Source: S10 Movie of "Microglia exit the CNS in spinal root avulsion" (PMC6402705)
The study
The authors use a laser to cut the sensory root of the spinal cord in living, anaesthetised zebrafish larvae, as a model of obstetrical brachial plexus injury, and film how phagocytic cells of the central and peripheral nervous system behave.

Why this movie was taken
It belongs to experiments on whether macrophages affect microglia. Laser settings were adjusted to limit peripheral damage, so that microglia could be followed at an injury without macrophages. Tg(pu1:gfp);Tg(sox10:mrfp) larva, 4 days post fertilization, spinning disk confocal, single panel. Green: pu1+ cells (microglia and macrophages share this marker; the authors tell them apart by starting location). Red: sox10+ glial and neuronal cells. Yellow box: injury site. White triangle: the microglia being followed. White circle: a tracking mark added by the authors on part of that cell. Excerpt of a 24-hour recording; printed clock 0 to 225 min; played at 10 frames per second. No scale bar is visible in the frames supplied.

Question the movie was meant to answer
How do the position and shape of a microglia change over time after a root injury when macrophages are absent from the site?

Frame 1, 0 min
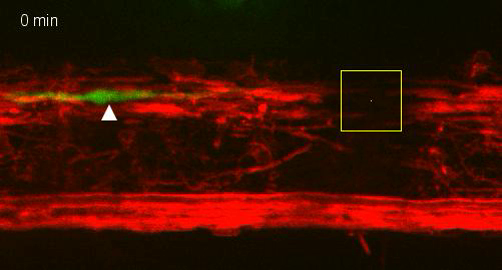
The spinal cord of a living larva runs along this view, with sox10+ glia and neurons outlining a dorsal tract, a sparser middle zone of branching processes and a dense ventral tract. Sensory axons normally enter the cord dorsally through their root, and microglia, its resident phagocytes, survey the tissue with motile processes. Damaged cells are known from other work to release cues such as ATP that draw microglial processes and sometimes whole cells. Macrophages usually compete for the same debris from the periphery, so sparing peripheral tissue lets the authors ask how a microglia behaves without them.

At the start of the recording, the cord is already disrupted at the injury: sox10 signal is nearly lost in the boxed dorsal tract and thinned beneath it, while the ventral tract remains continuous. Some of that loss could be bleaching by the laser rather than destroyed cells.

The followed pu1+ microglia lies in the dorsal tract several cell-body widths away. Its slender soma and long processes, extending both ways along the tract, suggest a cell fitted between fibres and probably surveying. One thin process points toward the injury but does not reach it. No distinct pu1+ cell occupies the site, so neither phagocyte type has visibly arrived.

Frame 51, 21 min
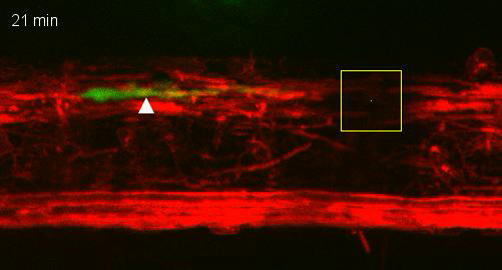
The microglia is polarizing toward the injury, rearranging its processes before its cell body moves. It withdraws the long process pointing away from the wound, mostly in the first 10 minutes and more slowly afterwards, leaving a short, blunt rear. On the injury side, pu1-driven GFP now fills a thicker arm that reaches further along the dorsal tract but still stops short of the site. The thickest part, probably the soma, has hardly moved, so the marker's advance follows the cell's redistributed mass rather than soma migration.

This one-sided change fits an attractive cue, perhaps ATP released from damaged cells, promoting actin-based protrusion ahead while actomyosin contraction pulls in the rear. The frames show neither the cue nor the motor, and ordinary process remodelling remains possible. Running along the tract suggests fibres guide the arm.

Another pu1+ cell appears briefly in the ventral tract, far from the wound, but the injury remains free of visible phagocytes.

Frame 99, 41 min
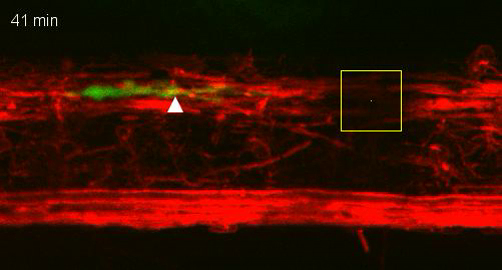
The microglia keeps shifting its contents toward the injury without yet carrying its cell body along. The near part of its leading arm thickens steadily, so pu1-driven GFP now runs as an almost continuous broad band from the rear swelling to the marker. That swelling, probably the soma, stays where it was, so the marker's advance still follows cytoplasm moving into the arm.

The far, thin end of the arm does not gain ground. It grows fainter and seems shorter, and the front now looks split into short strands among the sox10+ fibres. The cell may be trading a long exploratory process for a broader front, although a thin tip could also slip out of focus. A faint stub has reappeared at the rear, so polarization is incomplete.

This weakens the idea of steady extension toward an attractant and fits repeated probing before migration. The injury still holds no visible pu1+ cell, and its sox10 gap has not closed.

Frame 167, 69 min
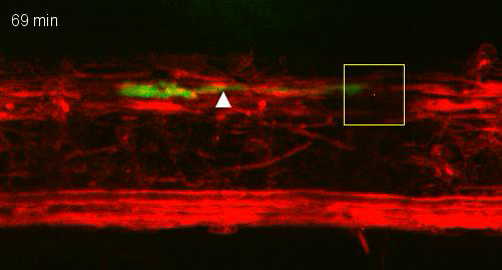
The microglia reaches the injury with a process before its cell body gets there. For most of this interval its arm lengthens and shortens without lasting gain. After about 59 minutes it extends rapidly along the dorsal tract, nears the wound by 64 minutes and has crossed its near edge by 66. By 69 minutes pu1-driven GFP forms a swollen tip there, joined by a faint thread to the body. That thread favours one stretched cell, although a second pu1+ cell arriving cannot be fully excluded.

The rear fluctuates, then pulls forward sharply in the last five minutes, leaving a shorter, compact body. Probably actin-driven protrusion found a path or a stronger cue and the tip gained a hold, with actomyosin contraction then drawing up the rear. The marker's latest jump still mainly reflects mass spread along the arm, but the body has begun to shift.

The earlier stall now looks like probing before commitment. The swollen tip may be contacting debris, but no engulfment is visible, and the sox10 gap remains open.

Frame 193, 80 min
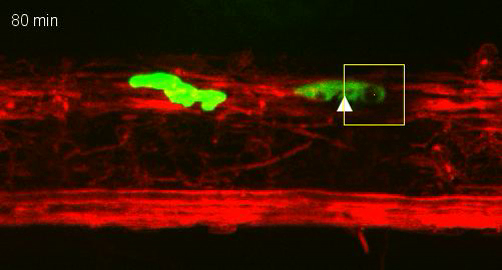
The microglia now carries its whole body to the injury along the path its process laid down, and its tip wraps a rounded space at the wound's centre. From 72 minutes a thin GFP ring, about a third of a box width across, closes around a dark centre. It opens near 74, re-forms by 75 at nearly the same place and size, and brightens as the body arrives. Repeated wrapping of one spot fits a phagocytic cup testing a rounded piece of debris; microglia elsewhere in the zebrafish cord form such cups around ablated neurons [PMC4553390]. The centre has no extra sox10 signal, so the cargo could be unlabelled, or the ring a fluid vacuole.

The rear glides forward steadily, covering about three injury-box widths in 11 minutes, while the front gains little, so the stretched cell shortens into a compact body straddling the wound's near edge. Probably the front gripped the tissue and actomyosin contraction pulled the rear along. The thread filling with GFP supports the single-cell reading. Faint strands reach the wound's far side near 78 minutes and withdraw by 80.

A second, far brighter pu1+ cell enters along the dorsal tract at about 70 minutes and moves toward the injury, bending as it goes. Its thick, sparsely branched shape suits amoeboid migration, but its unseen origin leaves microglia or macrophage open. It has not reached the wound.

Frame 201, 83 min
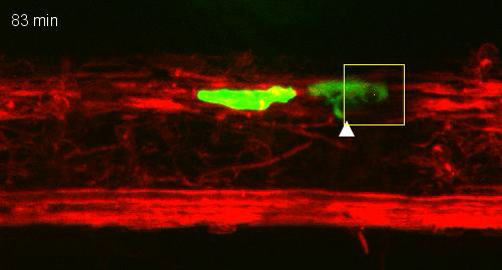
The microglia has settled at the wound and now probes its surroundings while its front keeps hold of the rounded space at the wound's centre. Between 81 and 82 minutes it sends out a thick, curved process ventrally from its body beside the near wound edge, toward the thinned tissue beneath. The marker moves down with this process, so it does not mean the soma is migrating ventrally. The rear still shortens slightly while the front holds its place, consistent with anchorage and the end of body translocation. The dark centre dims in contrast by 83 minutes as GFP-filled cytoplasm thickens around or over it, but it remains visible at the same spot. This persistence favours a lasting cup or vacuole over a passing membrane fold, although uptake is not yet shown.

The second pu1+ cell straightens and glides along the same dorsal tract, covering slightly more than one injury-box width in three minutes, then slows just behind the microglia. Front and rear advance together, supporting fast amoeboid migration, perhaps toward the same cues. A narrow gap remains, so contact is not shown. Sox10 overlap near its front stays put as the cell moves, suggesting fibres in projection rather than cargo.

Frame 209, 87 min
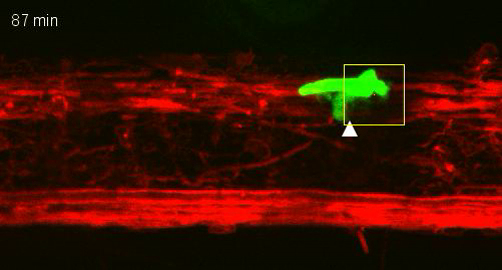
The second pu1+ cell does not stop behind the microglia. It keeps gliding along the dorsal tract and enters the injury, so the slowing noted earlier was no lasting halt. A narrow tip and rounded bulges appear at its front by 84 minutes. The cell then draws out into a smooth rod with a tapering rear, covering about one and a half box widths in four minutes. By 87 minutes its front has broadened into lobes, perhaps switching from travel to probing at a debris cue. Bulging followed by smooth gliding supports amoeboid movement, probably with actomyosin contraction helping. Sox10 overlap is lost as the cell passes, again favouring fibres in projection over cargo.

The microglia stays anchored: its ventral process holds its position, and its front still curves around the dark space at the wound's centre at 85 to 86 minutes, about 14 minutes after it first wrapped it. The newcomer's front then slides over that spot and hides it. The cells overlap in projection, so contact is likely but not proven. The newcomer could be a second microglia or a macrophage, so whether the site remains macrophage-free is uncertain.

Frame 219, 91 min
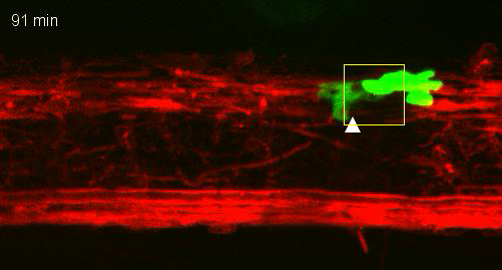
The second pu1+ cell passes through the injury instead of stopping there, so the lobes at 87 min were at most a brief pause and not the start of settled probing. Its front hardly gains ground until 88 min, then crosses the far edge by 89. The rear keeps following and moves about one box width in four minutes. A rounded dorsal bulge stays nearly fixed while the body flows past it, then disappears, suggesting a side protrusion abandoned for the tract path. By 91 min the front has split into several blunt lobes among the far sox10+ fibres, probably pseudopods testing routes between them. Overlap there fits projection; no cargo is evident.

The microglia stays behind, its ventral process still in place. As the newcomer clears, its branched body reappears with a rear stub and an arm into the wound, so close passage neither swept it along nor visibly displaced it. The ring at the wound's centre is gone, and a smaller GFP-poor spot now shows in its wound-side arm, closer to the near edge. This could be the wrapped object drawn in, but the transfer was hidden behind the newcomer. A faint process reaching deeper into the injury around 88 min does not persist.

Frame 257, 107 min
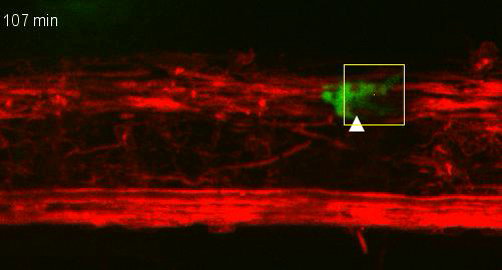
The second pu1+ cell abandons the wound and resumes fast travel along the dorsal tract. It advances about a third of a box width by 93 min with a lobed front, then draws into a slender rod. By 96 min its rear has moved a further box width and its front has left the field; it is gone by 99. This fits pseudopods sampling routes until one dominates, and damage cues did not hold it here. Only the followed microglia remains visible at the site.

The microglia stays anchored at the near edge while exploring the gap. Its front is blunt at 96 min, reaches nearly across by 99, withdraws by 101 and sends a thin dorsal process again by 107, with a faint veil spreading below. A rear arm lengthens, then retracts after 101, leaving little net translocation.

The small rounded GFP-poor spot in its wound-side body persists throughout and barely moves. Sox10 signal inside it rises slightly above the tract behind by 107 min. It could be a phagosome holding sox10+ debris, but with the body still, fibres in projection or the nucleus could look similar, so engulfment remains unproven. The sox10 gap stays open.

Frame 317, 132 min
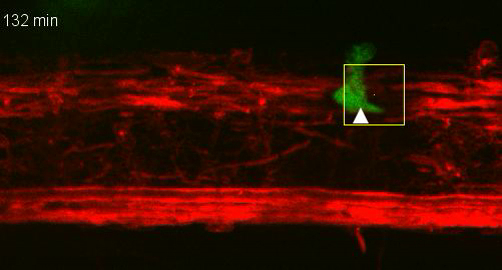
The microglia stays anchored at the wound's near edge and redirects its probing dorsally, sending thick protrusions beyond the dorsal sox10+ tract. Until 115 min it mainly remodels in place, with the rear arm retracting and regrowing while the thin dorsal process shortens. By 119 min its body is compact and a thicker arm with a rounded tip crosses the tract's dorsal edge. This arm broadens into lobes by 123 min and has pulled back by 127; by 132 another runs straight dorsally from the near edge, paired with a pointed ventral process into the gap.

Actin-rich protrusions are probably testing adhesion or cues while the body holds. The arm may be sampling the cord surface or the periphery, but the projection does not show the cord boundary, so exit is unproven.

The GFP-poor spot behaves like a body carried inside the cell. It shifts about a third of a box width toward the gap as the cell broadens, comes back by 128 min and sits at the base of the dorsal arm by 132. Its sox10 signal travels with it and by 126 to 131 min is nearly double that of the tract behind. Fixed fibres cannot move this way, and a nucleus would not carry sox10 signal, so this favours a phagosome holding sox10+ debris. No other pu1+ cell is visible at the site, and the sox10 gap remains.

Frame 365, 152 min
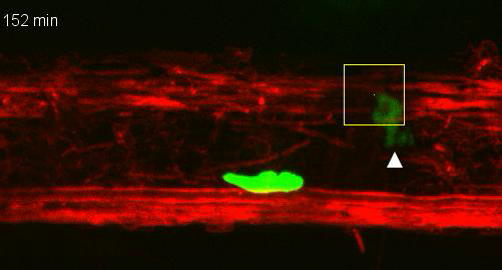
The microglia gives up its hold on the wound's near edge and moves its whole body, taking sox10+ material with it. It first flows into its dorsal arm: by 135 min most of its mass lies past the tract's dorsal edge, and by 138 min almost all of it. The small sox10+ spot rides inside the cell from 133 to 141 min, beyond the tract where no sox10+ fibre lies, and is about four times brighter than the surroundings. This is strong evidence that the microglia has engulfed sox10+ debris. The move also strengthens the case for a brief exit from the cord, though no boundary is labelled.

The cell then reverses. A thin process grows down through the gap from 137 min; by 142 min the body stretches along it as a slender diagonal, and by 145 min its dorsal end has pulled in, probably by actomyosin contraction behind a new front. It slows at the wound's far ventral side, with lobes reaching into the middle zone by 152 min. A GFP-poor spot still shows in the body, but fibres behind make its sox10 content unclear. Its fainter GFP may mean a deeper or flatter cell.

Another very bright pu1+ cell enters at 145 min and travels over two box widths every three to four minutes, lobed in front and tapered behind. It follows the middle zone down to the ventral tract, not toward the wound, arguing against a strong cue for it there. Whether it is the earlier visitor is unknown. The sox10 gap remains.

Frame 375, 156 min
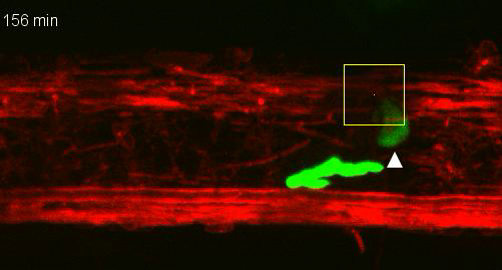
The very bright pu1+ cell slows and chooses a new route by letting two pseudopods compete. Bulges on its dorsal side grow from 153 min, and by 155 min its front is an almost even fork, one prong along the ventral tract and one in the middle zone. Within the next minute the dorsal prong shoots ahead while the ventral one shortens, probably because actin growth and cytoplasmic flow favour one front as contractility drains the other. Its rear follows by only about one box width in four minutes, well below its earlier speed. The winning prong leaves the tract and ends just ventral to the microglia, without visible contact. This softens the earlier argument that wound cues do not affect it, although open space could also explain the turn.

The microglia does not advance further. It draws in its dorsal part and fills its ventral lobes, becoming a compact, rounded cell at the wound's far ventral corner. Sox10 signal within its outline fits overlying fibres as well as cargo.

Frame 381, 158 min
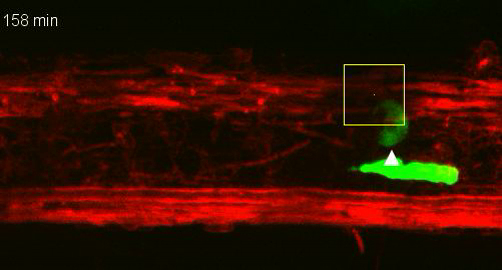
The very bright pu1+ cell commits to its winning front and passes ventral to the wound and the microglia without turning toward either. By 157 min its losing ventral prong has been absorbed, leaving one rod that glides through the middle zone. Front and rear each gain slightly more than one box width in two minutes, with the front slowing in the second. The blunt front and the thin strand trailing from the rear suggest amoeboid flow, with contractility probably peeling off the last adhesion. A small dorsal bulge stays in place while the body flows past, as in the earlier visitor. It faces the microglia, but no contact is visible. This pass favours open space over wound attraction as the reason for the turn at 156 min.

The microglia stays at the wound's far ventral corner, neither following nor withdrawing. Its dorsal end curls slightly back into the gap, making it crescent-shaped, probably local probing; no enclosed sox10+ cargo is evident.

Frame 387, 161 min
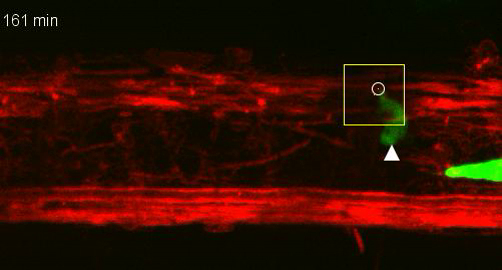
The microglia stays at the wound's far ventral corner and reaches back into the gap with a new process. Its dorsal end first broadens into an arch at 159 min, then draws into a narrow, pointed tip aimed dorsally by 161. The marker reappears at this tip while the ventral lobe holds its place, so it tracks a protrusion and not soma movement. Probably a broad actin-rich lobe has given way to one thinner probe. The thin sox10+ line across its body stays put, fitting a fibre in projection; the rounded inclusion carried earlier cannot be picked out here.

The very bright pu1+ cell leaves along the middle zone without touching the microglia in view. Its front widens into lobes and passes beyond the field, while its rear speeds up each minute and gains about one and a half box widths overall, probably through rear contraction after the trailing strand releases. A sox10 overlap stays fixed as the cell slides past it, from front to rear, which argues strongly against carried cargo.

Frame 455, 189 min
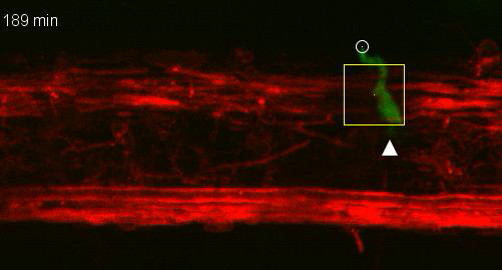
The microglia shifts its mass back from the ventral corner into the gap and repeatedly sends a long process out past the dorsal tract. By 165 min its crescent has mostly filled in, leaving a dim centre that is gone by 170, so this space gives no firm evidence of a phagosome. The cell then holds a broad body in the gap. A thin, pointed dorsal process lengthens until about 176 min, when it first passes the tract's dorsal edge. It then flickers, drawing back near 179, 181 and 184 min and re-extending each time, while the ventral lobe fades, returns with a small foot around 175 to 179 and fades again. Such fast advance and withdrawal fits actin-based probing.

In the last five minutes the process stays out, thickens and bends sharply beyond the tract. The body narrows to a spindle and the ventral lobe nearly vanishes, probably as contractility pushes cytoplasm into the winning front. Reusing the dorsal direction seen at 119 to 138 min suggests an easy route or a persistent cue there, perhaps the breach itself, but leaving the cord remains unproven.

The very bright cell is gone by 165 min, and the sox10 gap stays open.

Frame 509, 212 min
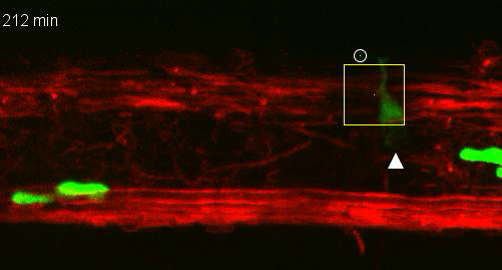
The microglia abandons its dorsal excursion and holds its body in the gap, so the "winning front" proposed at 189 min did not lead to migration. The bent arm is still thick at 193 min, but by 197 it has withdrawn inside the wound. Its contents probably flow back into the body, which broadens to a triangle as a faint, forked ventral lobe returns. A thinner process regrows along the same dorsal path and passes the tract's edge by 202 to 203 min, draws back inside by 206 to 207 and is out again by 210. The ventral lobe is strongest near 204, when the dorsal process is also out, and then fades. The soma barely moves, so the marker follows probing. Two fronts sharing limited cytoplasm or membrane could explain part of this, but they do not strictly alternate, and the dim lobe could also shift in depth.

Very bright pu1+ cells appear at both ends of the field. One enters the ventral tract by 209 to 210 min as a rod and by 212 has drawn into two bright parts, probably one cell with a dim waist. Another enters the middle zone from the opposite end, reaching the field's edge at about 209. Neither is at the wound. Their separation suggests several mobile cells rather than one returning visitor. The sox10 gap remains.

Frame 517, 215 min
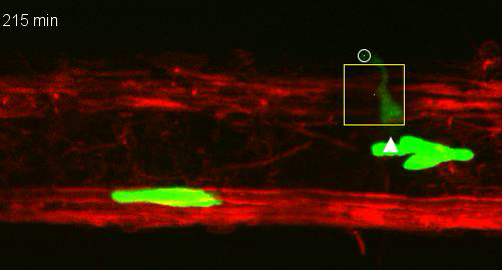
The two very bright pu1+ cells move toward each other along separate tracks, and the microglia stays at the wound. In the middle zone, the front bulges by 213 min, forks by 214 and sends its dorsal prong forward by 215 while the ventral one lags, another apparent pseudopod competition. The front gains about one and a half box widths in three minutes. It ends just ventral to the microglia, with no contact shown, and a sox10 overlap stays fixed as the cell passes, which again argues against cargo.

In the ventral tract, the two bright parts join by 214 min into a rod, confirming one cell whose waist had dimmed. Its front and rear both advance nearly two box widths. Both cells approach the wound's level, but neither turns into it, so attraction and patrol along open paths remain possible.

The microglia's body holds in the gap. Its dorsal tip curves over the tract's edge, much as at 189 min, and its ventral lobe stays faint.

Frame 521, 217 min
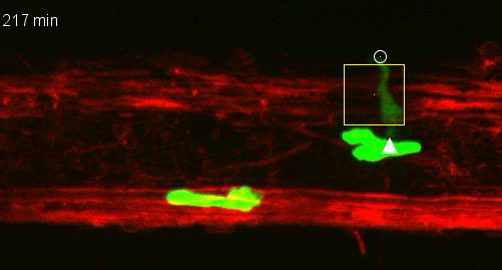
Both very bright pu1+ cells switch from gliding to probing, as their rears outrun their fronts and the cells shorten and broaden ahead. In the middle zone, the rear gains almost one box width in two minutes and the front only half. The lagging ventral prong is absorbed by 216 min, supporting pseudopod competition, but the leading front then splits into two new lobes that deepen into a fork by 217. Rear contraction is probably driving cytoplasm into several actin-rich fronts. The dorsal lobe ends just ventral to the wound's near corner, without entering. The ventral tract cell shows the same imbalance and grows a ragged dorsal lobe at its front.

The microglia's body holds in the gap. Its curved dorsal tip pulls in during the last minute, while its ventral process becomes slightly clearer and overlaps the passing cell's outline. This fits the earlier seesaw. Contact is possible, but glow from the brighter cell or overlap in depth could look the same, and neither cell visibly responds.

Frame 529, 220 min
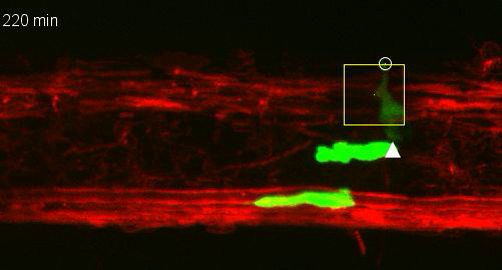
The middle-zone pu1+ cell settles its fork in favour of the ventral lobe, and so turns away from the wound's near corner. The lobe that lagged at 217 min overtakes by 218, and the dorsal one is absorbed into a single blunt rod by 219, probably as contractility drains the losing front. The cell gains less than half a box width overall, suggesting that probing slows its travel.

The ventral tract cell smooths its ragged lobe and glides about one and a half box widths, fastest mid-interval, before slowing with a small new bulge at its front. The two cells now overlap along the cord on separate tracks, without contact.

The microglia's body holds in the gap. Its dorsal tip withdraws inside the tract's edge by 219 min and thins, regaining little by 220, as its ventral process becomes clearer, again fitting the seesaw. That process stays visible as the bright cell's rear draws back, which weakens glow as its sole explanation.

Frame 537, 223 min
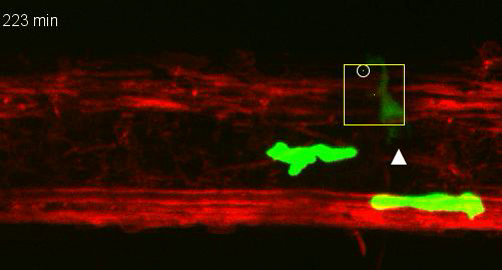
The microglia swings its effort back to the dorsal side while its body holds in the gap. Its dorsal process crosses the tract's edge again by 222 min and by 223 has a broader tip hooked toward the wound's near side, close to the marker, so the marker follows a bending process and not the soma. Its ventral process thins to faint strands, again fitting the seesaw. These strands remain after both bright cells have cleared them, so glow cannot be their sole source.

The two very bright pu1+ cells have passed each other and are leaving the wound's level in opposite directions without entering; only their rears still lie ventral to it. The ventral tract cell glides about two box widths, slowing in the last minute as its front grows a small ventral corner, probably a new pseudopod. The middle-zone cell creeps at first with a bulging front, then speeds up while splitting into a leading dorsal lobe and a ventral prong. Forking therefore need not slow travel, which softens the earlier suggestion. Neither cell visibly responds to the microglia or damage.

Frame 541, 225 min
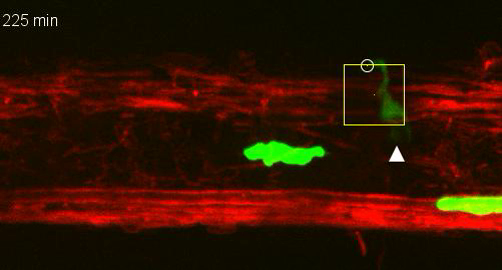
The microglia keeps its body in the gap while its dorsal process thins and its broad hooked tip narrows, drawing back slightly but still just crossing the tract's edge. The marker shifts dorsally by a fraction of a box width, so it still reports the process and not soma migration. The ventral strands stay faint, and the changes are too small to show another seesaw.

The middle-zone pu1+ cell resolves its fork in favour of the dorsal lobe. The ventral prong shortens by 224 min and is a broad bulge by 225, probably as contractility returns its contents to the body. Its front gains about 0.4 box width and its rear slightly more, so it shortens while a small ventral bulge persists near its front.

The ventral tract cell's rear advances just over one box width as its front leaves the field. Its ventral corner stays nearly in place as the body passes, so it did not become a visible new route. Neither cell turns back to the wound, and the sox10 gap remains open.

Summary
Damage in the cord probably releases cues that microglia sample with processes before they commit their bodies. The followed microglia began slender along the dorsal tract, several cell-body widths from the wound (0 min). It withdrew its rear process and thickened its wound-side arm by 21 min, then probed without lasting gain until about 59 min. A process entered the wound by 66 min and the body followed by 80 min, probably through front adhesion and rear contraction. Its front wrapped a rounded space at the wound's centre (72 to 86 min). A small sox10+ spot later moved inside the cell (about 117 to 131 min) and travelled with it beyond the dorsal tract (133 to 141 min), strong evidence of engulfed debris. The cell held the near edge until about 132 min, shifted past the dorsal tract by 138, then crossed to the far ventral side by 145. From about 165 min its body stayed in the gap while dorsal and ventral processes came and went. Much brighter pu1+ cells glided along the tracts; one crossed the wound (about 85 to 95 min), and later ones passed without entering. The sox10 gap stayed open.

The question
The movie answers partly. Over 225 min, the microglia changed from an elongated distant cell (0 min) to a polarized one (21 to 69 min), then a compact, branched cell at the wound (80 to 83 min) that took up sox10+ material. It stayed at or beside the wound, apart from a dorsal excursion around 138 min, repeatedly changing shape (152, 212 and 225 min). The triangle often tracks a process, so its path overstates soma movement. Macrophage absence is not established: an unidentified bright pu1+ cell crossed the site at 87 to 91 min. One cell, no comparison with macrophages present in this movie and a short excerpt leave cause and later behaviour open.

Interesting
1. The microglia carries a sox10+ inclusion away from the wound. The transport is clear because the spot moves with the cell beyond the fibres; that it came from the ring at 72 to 86 min is a guess, since another cell hid the transfer and the ring held no extra sox10 signal. Label phagosome membrane and lysosomes, and image in depth from first contact.

2. The bright pu1+ cells move fast as compact rods and do not settle at the wound, unlike the dimmer microglia. They resemble the very bright macrophages of the companion injury movie, whose dimmer microglia holds the sox10+ debris, but could be a different microglial state. The contrast is clear; identity is uncertain. Add a microglia-selective marker such as 4C4 staining or photoconvert cells by origin, and film uninjured cords.

3. The microglia repeatedly extends dorsally along a similar path, sometimes as its ventral process fades. It may be using a breach, with fronts competing for limited cytoplasm or membrane. Reuse is well supported; the mechanism is a guess, as both processes are sometimes out together (about 204 min). Label the cord boundary and membrane, image in depth, and ablate one process.

